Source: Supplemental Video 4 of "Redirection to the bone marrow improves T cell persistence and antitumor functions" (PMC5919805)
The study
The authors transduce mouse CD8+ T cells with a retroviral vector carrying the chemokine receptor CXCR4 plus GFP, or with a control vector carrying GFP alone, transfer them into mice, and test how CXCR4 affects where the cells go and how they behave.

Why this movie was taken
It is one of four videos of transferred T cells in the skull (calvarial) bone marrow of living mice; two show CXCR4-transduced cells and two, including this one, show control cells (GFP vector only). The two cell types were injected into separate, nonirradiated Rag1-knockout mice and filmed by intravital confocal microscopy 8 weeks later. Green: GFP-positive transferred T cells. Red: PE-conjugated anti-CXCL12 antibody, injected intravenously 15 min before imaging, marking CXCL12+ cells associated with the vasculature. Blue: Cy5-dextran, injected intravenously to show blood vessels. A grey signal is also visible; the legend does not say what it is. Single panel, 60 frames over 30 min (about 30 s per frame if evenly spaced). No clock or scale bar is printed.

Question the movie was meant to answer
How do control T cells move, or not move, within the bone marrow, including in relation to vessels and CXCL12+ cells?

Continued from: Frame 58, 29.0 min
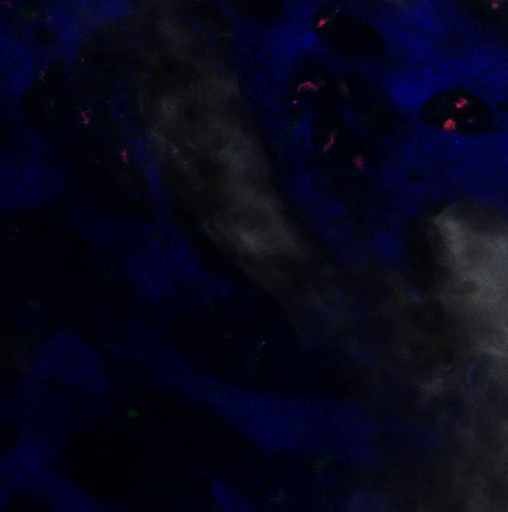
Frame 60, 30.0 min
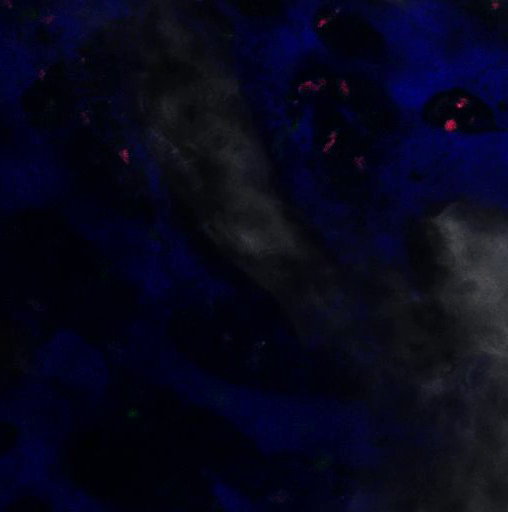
The control T cells end the movie as they spent its last minutes, with no resolvable crawling. The parked cell keeps its compact shape and place, and the T cell over the large sinusoid is still where it stopped about eight minutes ago. The T cell that left the CXCL12+ cluster shows only a slightly clearer GFP trace beside the vessel, which supports its staying nearby, mostly at another depth.

The CXCL12+ cells stay put while their label changes together on both sides of the matrix. By 29.5 min several cells that had been dimming regain label within one interval, and the small spot beside the curved cell fades. That partial, simultaneous reversal fits a slight depth change better than several cells remodelling together, and it explains the spot's fading without the spot having moved.

Over 30 minutes, these control cells crawled, reversed or parked; two slowly crossed onto the large sinusoid, and one had a prolonged but temporary association with CXCL12+ cells. Whether added CXCR4 changes this requires the companion movies.

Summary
Marrow sinusoids run through tissue in which perivascular and endothelial cells are known to supply CXCL12, and T cells can crawl there using their endogenous CXCR4. In the first four minutes, several control T cells near the large sinusoid elongated, paused and reversed, moving slowly enough to suggest amoeboid crawling rather than transport by blood. Two T cells later moved from that sinusoid's margin over its dextran-filled lumen (4.1-7.1 and 20.3-21.9 min), faded and stopped there. Between 4.6 and 5.6 min, another T cell crawled in to a CXCL12+ cluster beside a vessel. It stayed about 14 minutes, retracting into a compact body (10.2-10.7 min), re-extending at both ends (by 14.7 min) and stretching into a rod in the narrow perivascular space (18.3-19.3 min). It then withdrew by 22.9 min, leaving faint traces nearby. Other T cells came and went, mostly by apparent depth changes, while two dim ones held position. The CXCL12+ cells stayed in place. After about 23 min no crawling could be clearly resolved, but dextran in the large sinusoid dimmed by about 40% and CXCL12 label changed across the field, so a depth shift may have hidden some movement.

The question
This movie answers the question partly. Control T cells are mixed: some crawl, with stops and reversals (one vessel-associated cell is still creeping at 21 min), while others stay parked (0.0-30.0 min). Their relation to vessels varies: some vessel-directed steps reverse (3.6, 8.1 min), but two cells crossed onto the large sinusoid and were not seen to return. They did not displace dextran, so entry into the blood is not shown. Most stay away from bright CXCL12+ cells. The clear exception is the association from about 5.1 to 19.3 min, which was prolonged, active and temporary. Apposition in one plane cannot establish contact or CXCL12 signalling, and depth changes interrupt most tracks. The sample is a handful of cells, with no scale bar for speeds, and the effect of added CXCR4 requires the companion movies.

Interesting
1. The T cell at the CXCL12+ cluster changes shape far more than position, then forms a forked rod in a narrow space (8.1-19.3 min). It may be searching a niche while the vessel wall confines it. I am confident of the shape change, less so of its cause, or of whether a faint outer GFP patch belonged to it or to a second T cell. Three-dimensional imaging with labelled endothelium and acute CXCR4 blockade could separate adhesion from confinement.

2. Two dim GFP-positive cells in the tissue beyond the large sinusoid stay put throughout, away from bright CXCL12+ cells. They could be resting T cells held by other signals such as IL-15 or integrins, but could also lie deep or be autofluorescent phagocytes. Their immobility is fairly certain, their identity not. A CD8 label, spectral imaging, and IL-15 or integrin blockade would test this.

3. Two T cells crawl slowly from the large sinusoid's margin over the vessel and then hold still, the second for about eight minutes. They may be on the wall, above or below the lumen, or starting to enter it; I favour a position on or outside the wall, because dextran is not displaced. Z-stacks with labelled endothelium would show whether any cell crosses it. A dextran-free gap in the wide vessel, visible at one site throughout, needs the same test; a tissue pillar or lodged cell would fit.

